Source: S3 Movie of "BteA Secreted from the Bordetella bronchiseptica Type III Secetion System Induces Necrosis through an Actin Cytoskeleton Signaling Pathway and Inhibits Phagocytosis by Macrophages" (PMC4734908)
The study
The authors infect cultured mammalian cells with B. bronchiseptica, a bacterium that injects effector proteins into host cells through a type III secretion system, and test what one effector, BteA, does to the host cells.

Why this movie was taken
It is the uninfected control for matching movies of cells given wild-type or BteA-deficient bacteria. It shows L2 cells (rat lung epithelial line) in a glass-bottomed dish at 37°C and 5% CO2, with no bacteria added. The cells were transfected with a plasmid encoding EGFP, used to make cell shape visible; the signal is shown in greyscale. Single panel, labelled "uninfected", filmed on a spinning-disk confocal microscope. One frame per minute; the printed clock runs from 5 to 154 min. In the infected movies, time counts from addition of bacteria. Playback is 180 times real time. Scale bar 10 µm. The paper does not identify the structures inside the cell.

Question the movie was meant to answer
How do the shape and edges of an L2 cell behave over about two and a half hours of imaging without bacteria?

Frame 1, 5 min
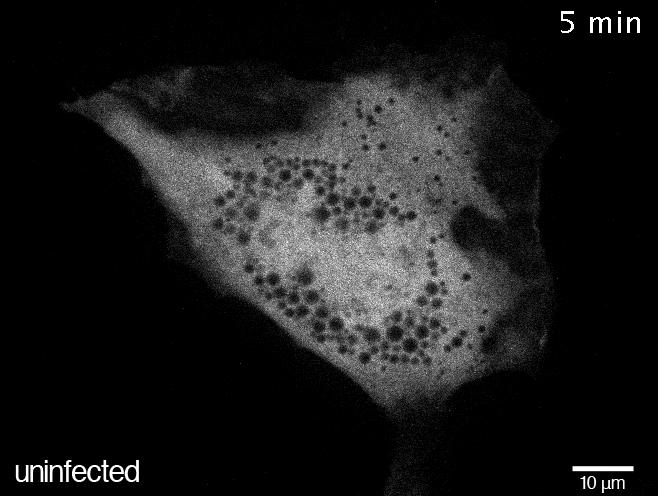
This is a single L2 lung epithelial cell, spread to roughly 80 µm and held out by adhesions to the glass. In cells like this, actin polymerisation pushes thin lamellae outward while actomyosin tension pulls the margin in between anchored corners, so the outline reflects a running balance of protrusion, adhesion and contraction. This control asks how that balance behaves without bacteria, as the baseline for judging what BteA does to shape and membrane integrity.

Free EGFP fills the cytosol and is small enough to enter the nucleus, which is probably the smoother bright region in the middle. Signal strength partly follows how much cytoplasm lies in the confocal section, so the faint sheets along the upper and right margins are probably thin lamellae. One of them spans the bay beside the pointed corner and ends in its own outer edge. The retained EGFP argues for an intact plasma membrane.

The cell now looks well spread and polarised, with one long, gently curved edge fringed by a faint skirt, probably under tension, and a pointed corner at one end. At the other, a strand roughly a tenth as bright as the cell body meets it; this could be the cell's own thin process or a dimmer neighbour. Round compartments up to about 2.5 µm wide exclude EGFP and crowd around the presumed nucleus, with smaller ones scattered outward. They could be lipid droplets, endolysosomal vacuoles or lamellar-body-like organelles; EGFP exclusion alone cannot distinguish them. One frame cannot show which edges are moving.

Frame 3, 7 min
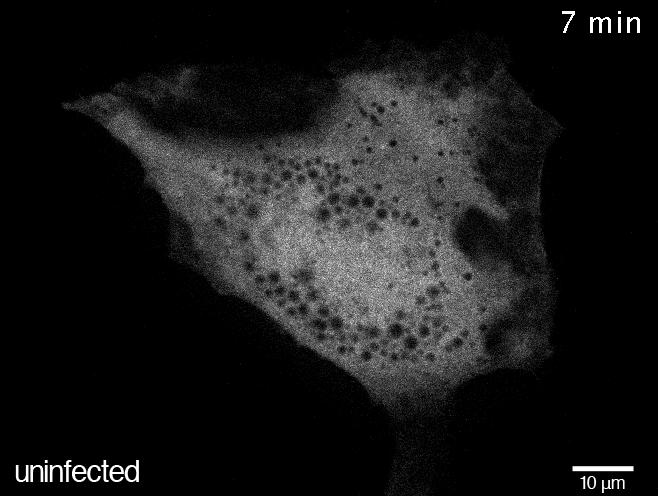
The cell holds its overall shape while its margin makes only small adjustments. The right-hand corners reach outward by about 1 µm, consistent with local actin-driven protrusion, while the pointed tip and lower strand stay in place, suggesting that adhesions are holding. The low, irregular skirt shows more clearly along the long edge. Because many compartments also look softer and the cell body dimmer, a small focal shift toward the glass may explain the skirt, and part of the corner change, better than new growth.

The cytoplasm is not static: one small EGFP-excluding compartment outside the perinuclear cluster moves about 1.5-2 µm in two minutes, whereas several of the large ones near the presumed nucleus shift much less. Crowding or cytoskeletal anchoring could hold the larger ones. Motor transport, cytoplasmic flow or diffusion could move the small one; one-minute sampling cannot separate these. The dimming is confined to thick regions, about 10% over the presumed nucleus, while most of the right lamella brightens by roughly 30-45%. Leakage would not brighten the thin sheets, so nothing here suggests rupture.

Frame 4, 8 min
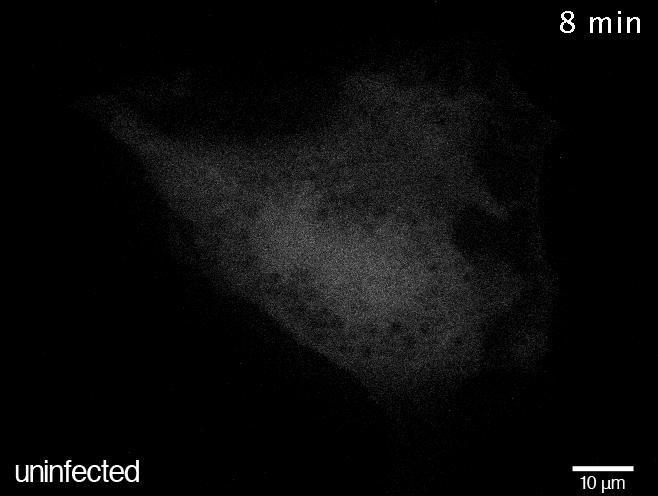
The cell probably did not change much in this minute. The same corners, long edge and inward bays remain in place, so there is no sign of retraction or rounding, and its adhesions are probably still holding. EGFP signal falls steeply across the whole cell while the compartments blur. A few near the lower side of the presumed nucleus remain faintly visible close to where they were, which argues against their sudden loss.

Leakage of EGFP through a ruptured membrane could also dim the cell this fast, but it would not by itself blur the compartments. The confocal plane slipping off the cell explains both, and explains why the thick central region outlasts the thin lamellae and lower process. A later return of signal would decide it, since leaked EGFP could not be replaced in minutes. Fine edge movements and compartment transport cannot be judged here.

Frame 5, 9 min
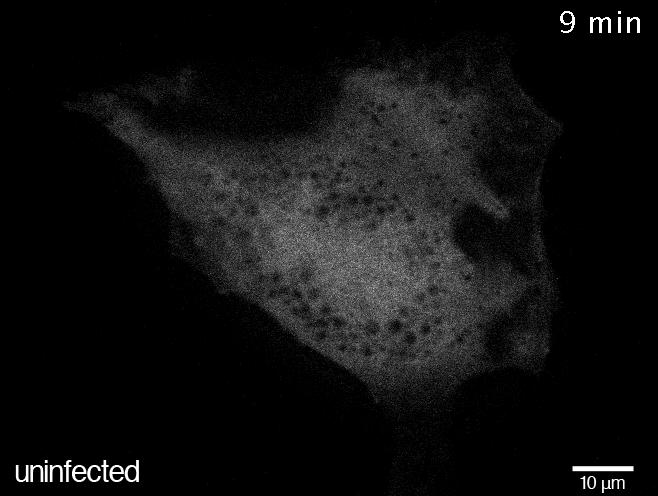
The cell has kept its EGFP, so its plasma membrane was very probably intact throughout the dimming. Within a minute the signal climbs back to about 70% of its 7 min level over the presumed nucleus and a little over half in the surrounding cytoplasm, far too fast for new EGFP to be made and mature, and the compartments sharpen with it. This is the test set up in the last note; the return is only partial, but it favours a focal slip over leakage.

The compartments also persisted. The larger ones below the presumed nucleus reappear within about a micrometre of the faint positions seen at 8 min, so they did not disperse or fuse on a large scale. They again flank a smooth, compartment-free centre, which fits a nucleus.

The pointed tip, right-hand corners and deep bay on the right keep their places, so adhesion and contractile tension still appear balanced. The thin right margin, low skirt and lower strand show more clearly, but refocusing explains this without new protrusion.

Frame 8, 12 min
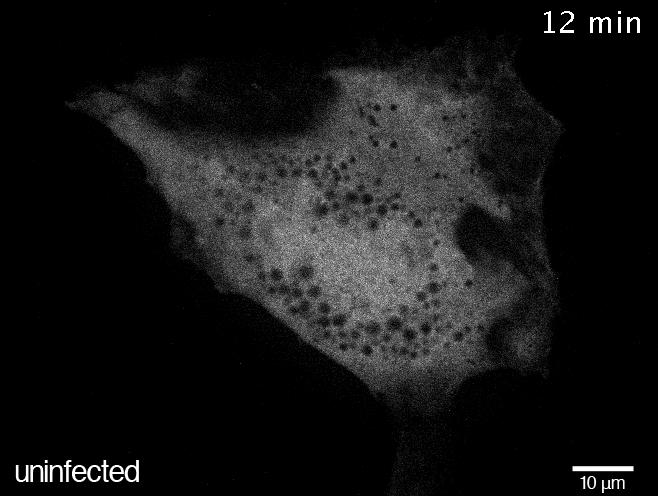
The cell keeps its shape and internal layout over these three minutes, so the uninfected baseline so far is a held outline rather than spreading or retraction. The pointed tip, right-hand corners and bays stay within about a micrometre of their earlier positions, suggesting that adhesions still balance contractile tension. EGFP brightens mostly between 9 and 11 min, by about 30% over the presumed nucleus and 40-65% in both the surrounding cytoplasm and the thin right lamella, while the compartments sharpen. Thick and thin regions recovering together fits the focal plane still returning to the cell, not new EGFP.

Compartments now ring the smooth centre more completely, strengthening its reading as a nucleus; a faint darker patch inside might be a nucleolus. The extra compartments mostly sharpen where faint ones already were, so this is not evidence of new vacuoles. Several small outlying compartments also barely move, so the mobile one at 7 min was not typical of its size class. Cytoskeletal tethering or a crowded cytoplasm probably confines most of them on this timescale.

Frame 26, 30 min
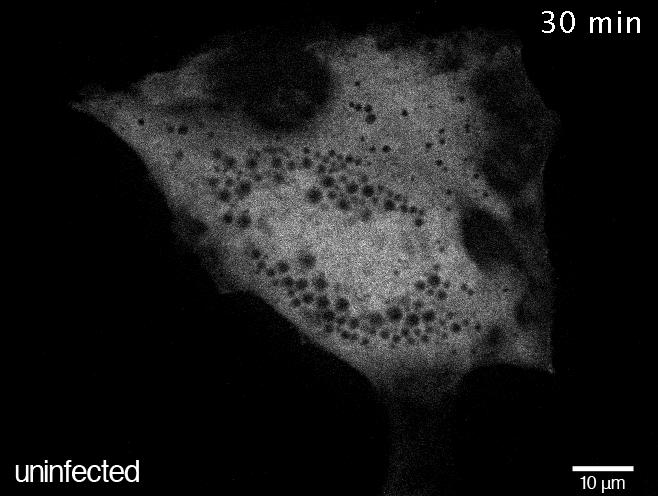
The cell is now protruding its thin upper margin. The outer edge of the sheet that spans the bay beside the pointed tip moves outward by about 5-6 µm in 18 minutes, roughly 0.3 µm/min, and the margin farther from the tip follows by 3-5 µm. Actin polymerisation would drive this. EGFP-filled cytoplasm moves in behind it from the tip side, so the wide bay narrows gradually to a rounded dark pocket. Focus alone fits poorly, because the thin right lamella stays dim. The sharp moving edge beyond the pocket shows that the pocket lies within a very thin sheet and is not bare glass open to the outside.

The compartment ring and its smooth centre drift about 1-2 µm the same way, and the lower edge, where the strand meets it, draws up by a similar amount. The right corners and skirt of the long edge barely move, so this is the cell body shifting toward its protruding margin, probably by actomyosin or microtubule forces, rather than stage drift. Several small compartments now occupy the arm toward the tip, by transport or by coming into focus. Retained EGFP and a persistent ring show no sign of rupture, so slow local remodelling belongs in the uninfected baseline.

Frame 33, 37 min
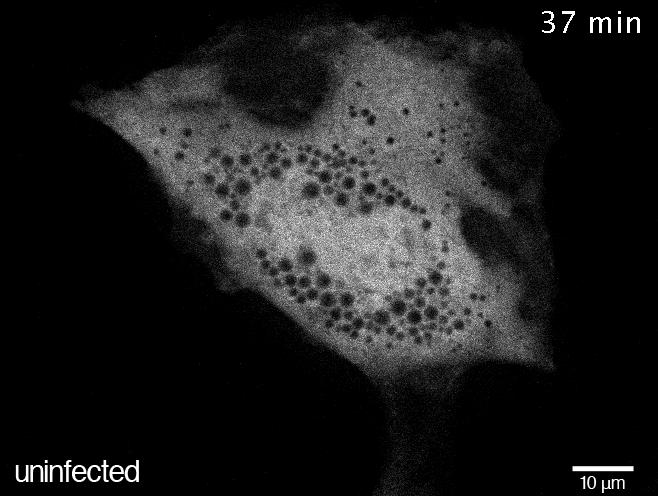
The cell keeps protruding its upper margin at about the pace seen before: the outer edge of the thin sheet above the pocket moves out another 1.5-3 µm in seven minutes. EGFP-filled cytoplasm follows, advancing about 2 µm into the tip-side wall of the pocket, and a darker streak in the arm toward the tip partly fills in. Actin-driven protrusion of a thin sheet, then thickening behind it, would do this. The tip, long edge and right-hand bay hold their places, so adhesion still seems to balance tension there.

The compartments look darker and sharper, and small ones now nearly close the ring on the right. The larger ones can be followed individually, moving only about 1 µm or less without obvious fusion, so the cell is probably not making new vacuoles. Because the right lamella fades slightly while the body brightens, a slightly deeper focal plane is the likelier cause.

Faint darker patches also persist within the smooth centre. Nucleoli or nuclear folds would fit, supporting its reading as a nucleus, though out-of-focus compartments remain possible.

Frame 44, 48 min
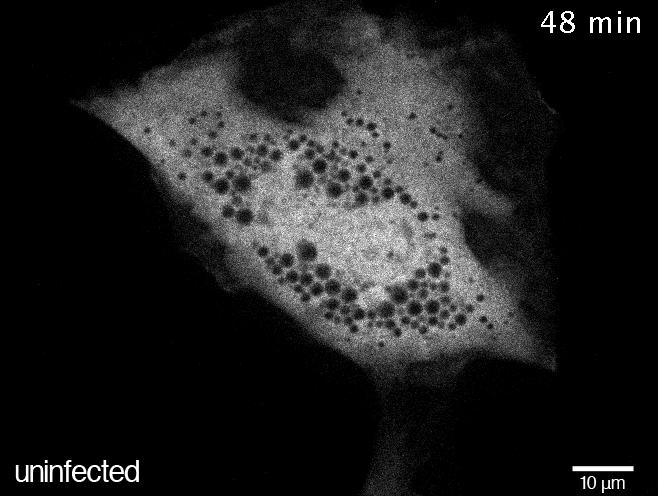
The cell carries its upper margin still farther out, though more slowly where it can be followed. The sheet's outer edge advances about 1-2 µm on the tip side of the pocket; directly above the pocket it passes out of the recorded field by about 43 min. The right lamella fades rather than brightens, so focus alone is an unlikely explanation and continued actin-driven protrusion is probable.

The pocket shifts about 2 µm away from the tip rather than simply closing: cytoplasm thickens on its tip side while the opposite wall gives way. This suggests that cytoplasm is being redistributed around a thin region. The compartment ring drifts about 1-2 µm toward the same margin, unevenly around its circumference, and the lower edge draws up by about 1 µm behind it, whereas the tip and lower right corner hold. The cell body is therefore creeping toward its protruding side, by internal cytoskeletal forces or flow.

The dim strand at the lower edge is now brighter farther from our cell than close to it. A tapering process of our own cell would not easily look like that, so a neighbour becomes possible. Retained EGFP and recognisable large compartments show no rupture or widespread fusion.

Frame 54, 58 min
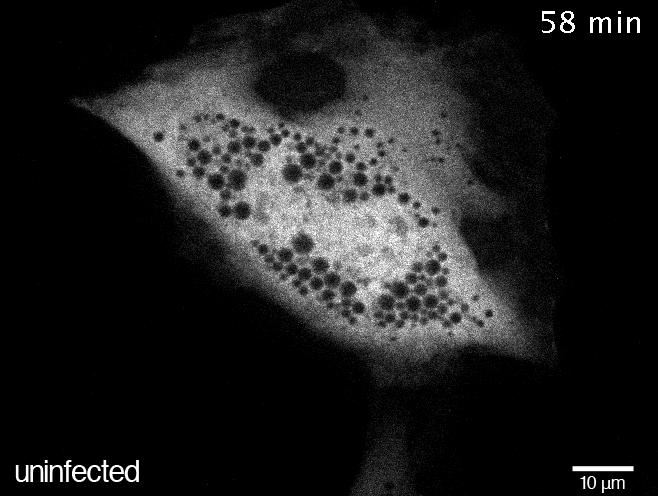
The cell is closing cytoplasm around the dark pocket while its overall spread area holds. The pocket's tip-side wall advances gradually by about 3 µm and its lower wall by about 1 µm, while the far wall barely moves, so it is now shrinking rather than shifting. A clearer rim also appears on its outer side. Cytoplasmic flow or thickening of a thin sheet could do this, but the smooth oval outline also fits a large EGFP-free vacuole or an object pressing on the cell.

The upper compartments move about 2 µm toward the tip and upper margin, and the lower ones and presumed nucleus about 1 µm. One small compartment travels farther into the tip arm, probably along the cytoskeleton. The large compartments stay recognisable, without evident fusion.

The lower edge draws in by about 1 µm as the body shifts, and the pointed upper right-hand corner begins to blunt, also by about 1 µm. The long-edge skirt, right lamella and lower corner fade while the cell body stays bright. A deeper focal plane explains that fading, and perhaps the gap opening in the lower compartment cluster, but not the steady movement of the lower edge.

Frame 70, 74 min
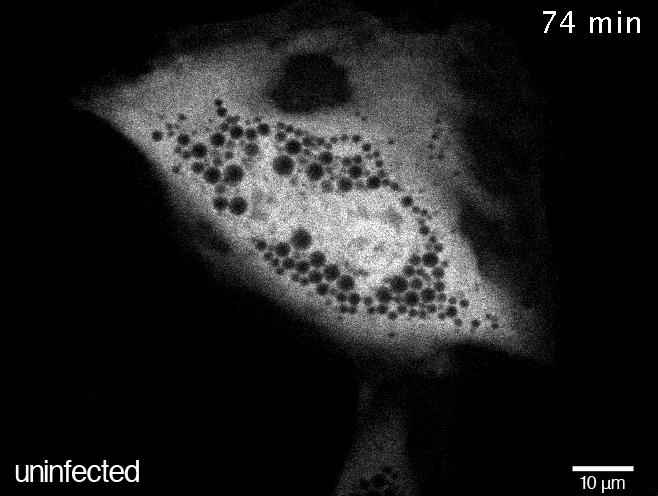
The cell is packing its compartments more tightly around the presumed nucleus while its margin keeps changing. Small ones on the upper side move inward by about 1-2 µm, and the gaps in the right and lower parts of the ring largely close, while several large ones stay recognisable and shift only 1-2 µm. Microtubule motors or actomyosin flow could gather them, though slight focal change may add some.

The thin upper sheet protrudes about 4 µm on the side nearer the tip. Elsewhere the edge gives way: the lower border and the blunting upper right-hand corner each withdraw by about 1-1.5 µm, while the tip and lower right corner hold. Cytoplasm advances about 3 µm into the pocket's tip side, while the opposite wall yields about 1 µm. The pocket's outline turns angular, making a rounded, pressurised vacuole less likely than a thin region bounded by cytoplasm. From about 63 min, the long-edge skirt becomes irregular and encloses small dark gaps, probably through ruffling or uneven thickening.

A compartment cluster progressively enters view along the dim lower strand, which broadens away from our cell. Transport toward our cell is possible, but a dim EGFP-positive neighbour with its own organelles is now the simpler reading.

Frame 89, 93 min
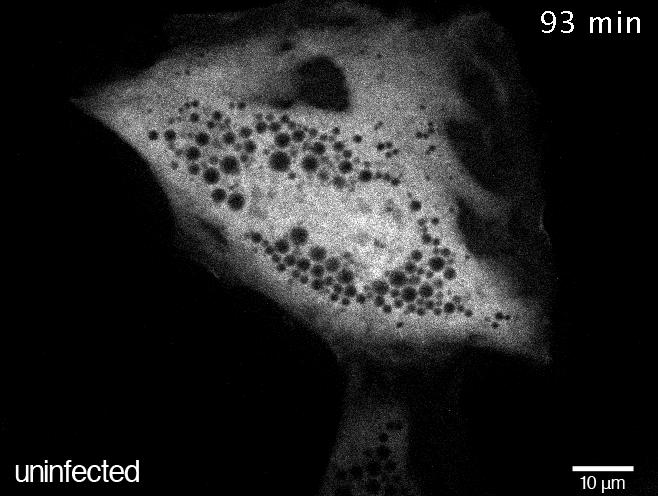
The cell is filling the pocket from its tip side while losing its upper right-hand corner. The pocket wall advances fairly steadily by about 4 µm, a little faster after about 83 min, leaving a thin dark strip behind while the opposite wall moves 1 µm or less. A graded, one-sided front fits protrusion or thickening of a thin sheet, and further weakens the vacuole idea. The upper right-hand corner draws in by about 2.5 µm more, leaving a blunt margin that stays blunt when the lamella sharpens again, so focus did not simply hide it. Probably its adhesion was released. The tip and lower right corner hold, and the thin upper sheet near the tip advances about 2 µm.

The compartment packing I described is partly reversing. From about 77 min, small ones leave the upper side of the ring and scatter 1-3 µm toward the right lamella, opening a gap, whereas the large ones shift about 1 µm or less. Motor transport or cytoplasmic flow could move them; focus may add some, since the right lamella, lower corner and skirt sharpen together as if the plane moved toward the glass. The dark patches in the presumed nucleus persist, as nucleoli might.

In the dim strand, the leading compartments advance about 7 µm toward our cell as it broadens. Its weaker EGFP and separate cluster favour a neighbouring cell extending in, though no boundary is resolved.

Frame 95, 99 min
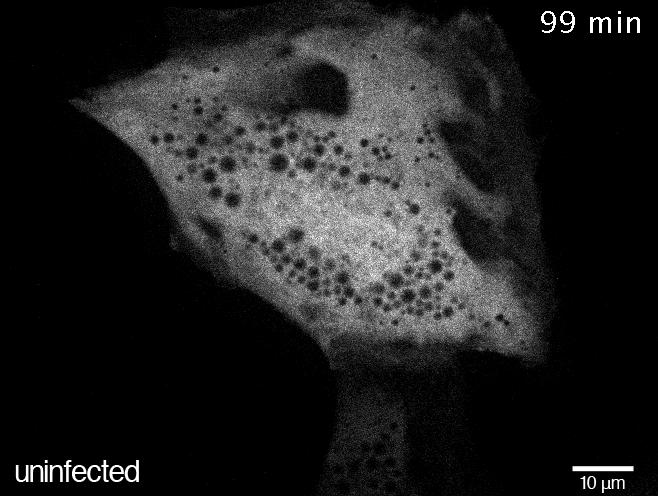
The cell keeps its spread shape and partly thins the pocket wall it had been filling. Cytoplasm on the tip side dims over a band about 5 µm wide, mainly after 95 min, while the opposite wall stays put. A thin sheet withdrawing or losing cytoplasm to neighbouring regions would fit, and the filling in my last note now looks reversible. The lower end of the long edge moves outward by about 1.5-2 µm, by local protrusion or partly by coming into focus.

The long-edge skirt and ridges in the right lamella brighten as the cell body dims, the larger compartments look smaller and the dark patches in the presumed nucleus fade. A plane slightly closer to the glass, cutting round compartments nearer their undersides, explains this better than shrinkage or EGFP loss. Small compartments spread a few micrometres from the tip-side cluster toward the upper margin, perhaps by transport, though some may only be coming into focus; large ones barely shift.

A dim band now separates the cell's lower edge from the still dimmer strand, which broadens further while its compartments advance by only about 1 µm. This strengthens the case for a neighbouring cell, without proving it.

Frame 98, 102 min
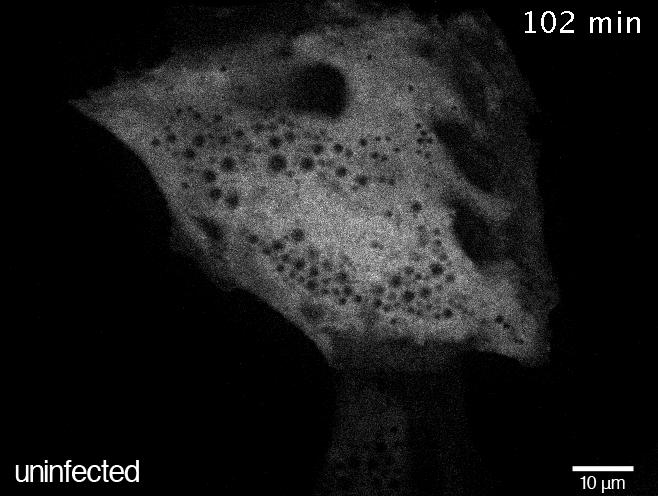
The cell holds its shape over these three minutes: the tip, lower right corner and pocket's far wall stay put, so adhesion still appears to balance contractile tension. The former upper right-hand corner remains a blunt margin with a small notch. Cytoplasm beside the pocket's tip side continues to thin: close to the pocket its EGFP falls from about two-thirds to about half of the cell-body level, so the recent loss is still deepening and has not refilled.

EGFP dims over the cell body, most clearly in the last minute, while the compartments lose contrast. The right-lamella ridges hardly dim, which fits the focal plane continuing toward the glass better than bleaching or leakage, both of which should dim thick and thin regions in similar proportion. The intact outline gives no sign of rupture.

The large compartments keep their places to within about a micrometre, without evident fusion, while a few small ones shift by a similar amount. By 101 min another small one joins the short row pointing into the lower right corner, perhaps by transport along the cytoskeleton, though it could simply have come into focus.

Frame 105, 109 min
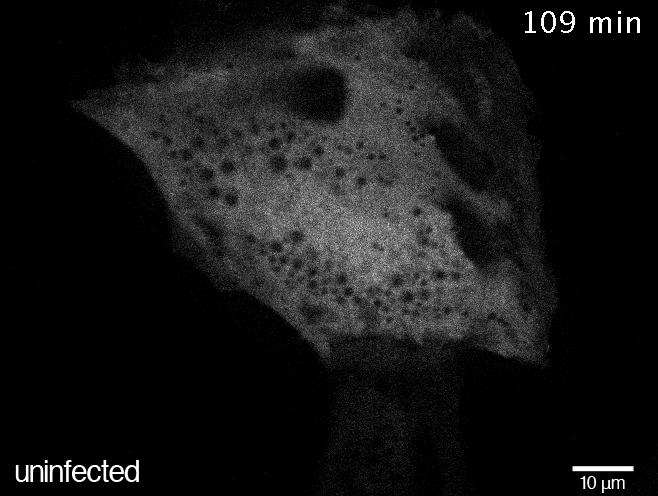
The cell holds most of its outline while mainly rearranging small compartments beside the upper right-hand bay. At 102 min these form a compact group. From about 105 min they re-sort within a minute or two into a line, and by 109 min several lie up to a few micrometres toward the upper margin while others stay by the bay. The bay itself widens by about 1-1.5 µm as the thick cytoplasm beside it draws back. The large compartments around the presumed nucleus move only about 1 µm or less, without evident fusion. The line suggests travel along a cytoskeletal track, though exchange with neighbouring planes makes individual identities uncertain.

The tip, lower right corner and pocket's far wall keep their places within about a micrometre, so adhesion and tension still seem balanced there. Cytoplasm on the pocket's tip side stays thin, with no refilling. At the lower edge, the boundary with the dim strand becomes a sharper, slightly scalloped EGFP step, as expected where two separate cytoplasms meet.

EGFP fades further, by about 15% over the presumed nucleus and right lamella and about 20% in the surrounding cytoplasm, and the compartments blur, including those in the strand. The loss of sharpness favours continued focal drift over leakage, though some bleaching could add to it.

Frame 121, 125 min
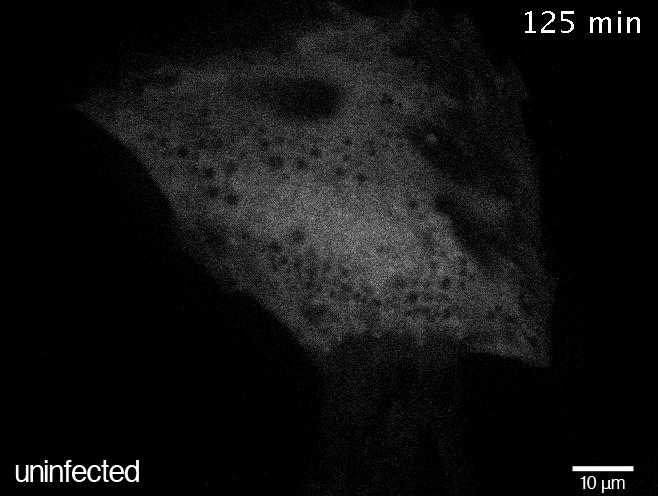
The cell is pulling back parts of its upper margin. The thin sheet near the tip withdraws by about 6 µm, mostly between 109 and 125 min, and the margin above the right lamella by about 5 µm. Next to the upper right-hand bay, thick cytoplasm draws back by another 2-4 µm, leaving a bright EGFP-containing spot in place, perhaps a small fold or an adhesion-held remnant. Actomyosin contraction after local loss of adhesion could do this; dimming alone would not move these edges so unevenly. The tip and lower right corner hold, with no rounding or collapse.

The pocket is reshaped rather than closed. Cytoplasm moves about 2 µm into its outer side and less into the inner side, flattening it, while its tip end stays a graded dim zone, further weakening the rigid-vacuole idea. Several small compartments gather toward the upper margin by 112 min and then stay close together, whereas the large ones move about 1 µm or less.

EGFP fades gradually everywhere, but unevenly: by about a fifth over the presumed nucleus and over a third in the surrounding cytoplasm, as the compartments blur. Bleaching or leakage should dim both alike, so focal drift is the likelier main cause, although a slow leak cannot be excluded from brightness alone.

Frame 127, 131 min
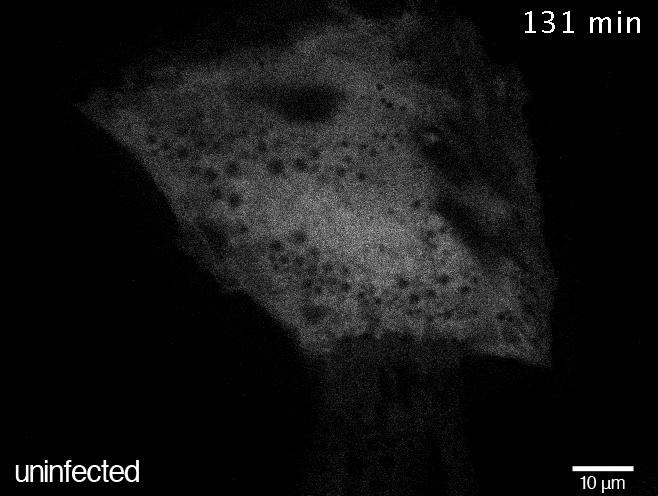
The cell holds its spread shape and very probably an intact membrane. EGFP and compartment contrast weaken from about 127 min, then recover together within the last minute, to the 125 min level or slightly above. Leaked EGFP could not be replaced that fast, so this dip is most likely focal. Bleaching may still underlie part of the longer fade, but a continuous leak now looks less likely.

The lower end of the long edge, beside the dim strand, moves outward by only about 0.5-1 µm. Local lamellar protrusion would fit, but refocusing could produce a step this small, as the skirt and the strand's compartments clear at the same time. The pointed tip and lower right corner stay put, suggesting that their adhesions hold.

The pocket shifts about 1 µm or less toward the presumed nucleus without closing. Large compartments reappear near their earlier positions without evident fusion. The short row of small ones toward the upper margin looks more spread out, by transport or by coming into focus, and the bright spot by the right-hand bay remains.

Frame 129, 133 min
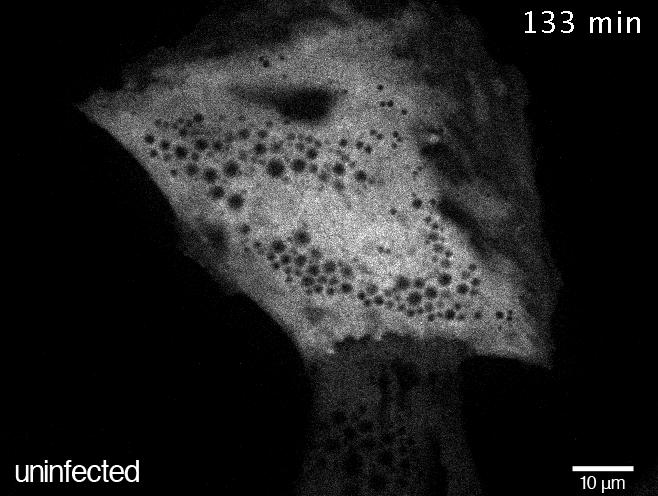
The cell still holds plenty of EGFP, so its plasma membrane was very probably intact through the long fade. Signal rises by about a third in the cell body by 132 min and by 133 min has roughly doubled from its 131 min level, while the presumed nucleus and the right lamella gain about 60%. A rise this fast in thick and thin regions, with compartments sharpening, fits the focal plane moving back up into the cell, and shows that bleaching accounts for little of the fade.

The compartments persisted too: the large ones sharpen within about a micrometre of their earlier places, and the many small ones between them are probably refocused rather than newly made. A few small ones near the upper margin shift about 1 µm or less, perhaps by transport. The pocket stays dark and keeps its tapered end, while the tip and lower right corner hold. The upper sheet remains drawn back after refocusing, so its earlier withdrawal was real.

The sharp, scalloped EGFP step still separates the cell from the lower strand, which is thick enough to hold similar-sized compartments yet much dimmer. Free EGFP would even out within one continuous cytoplasm, so a neighbouring, lower-expressing cell is now very likely.

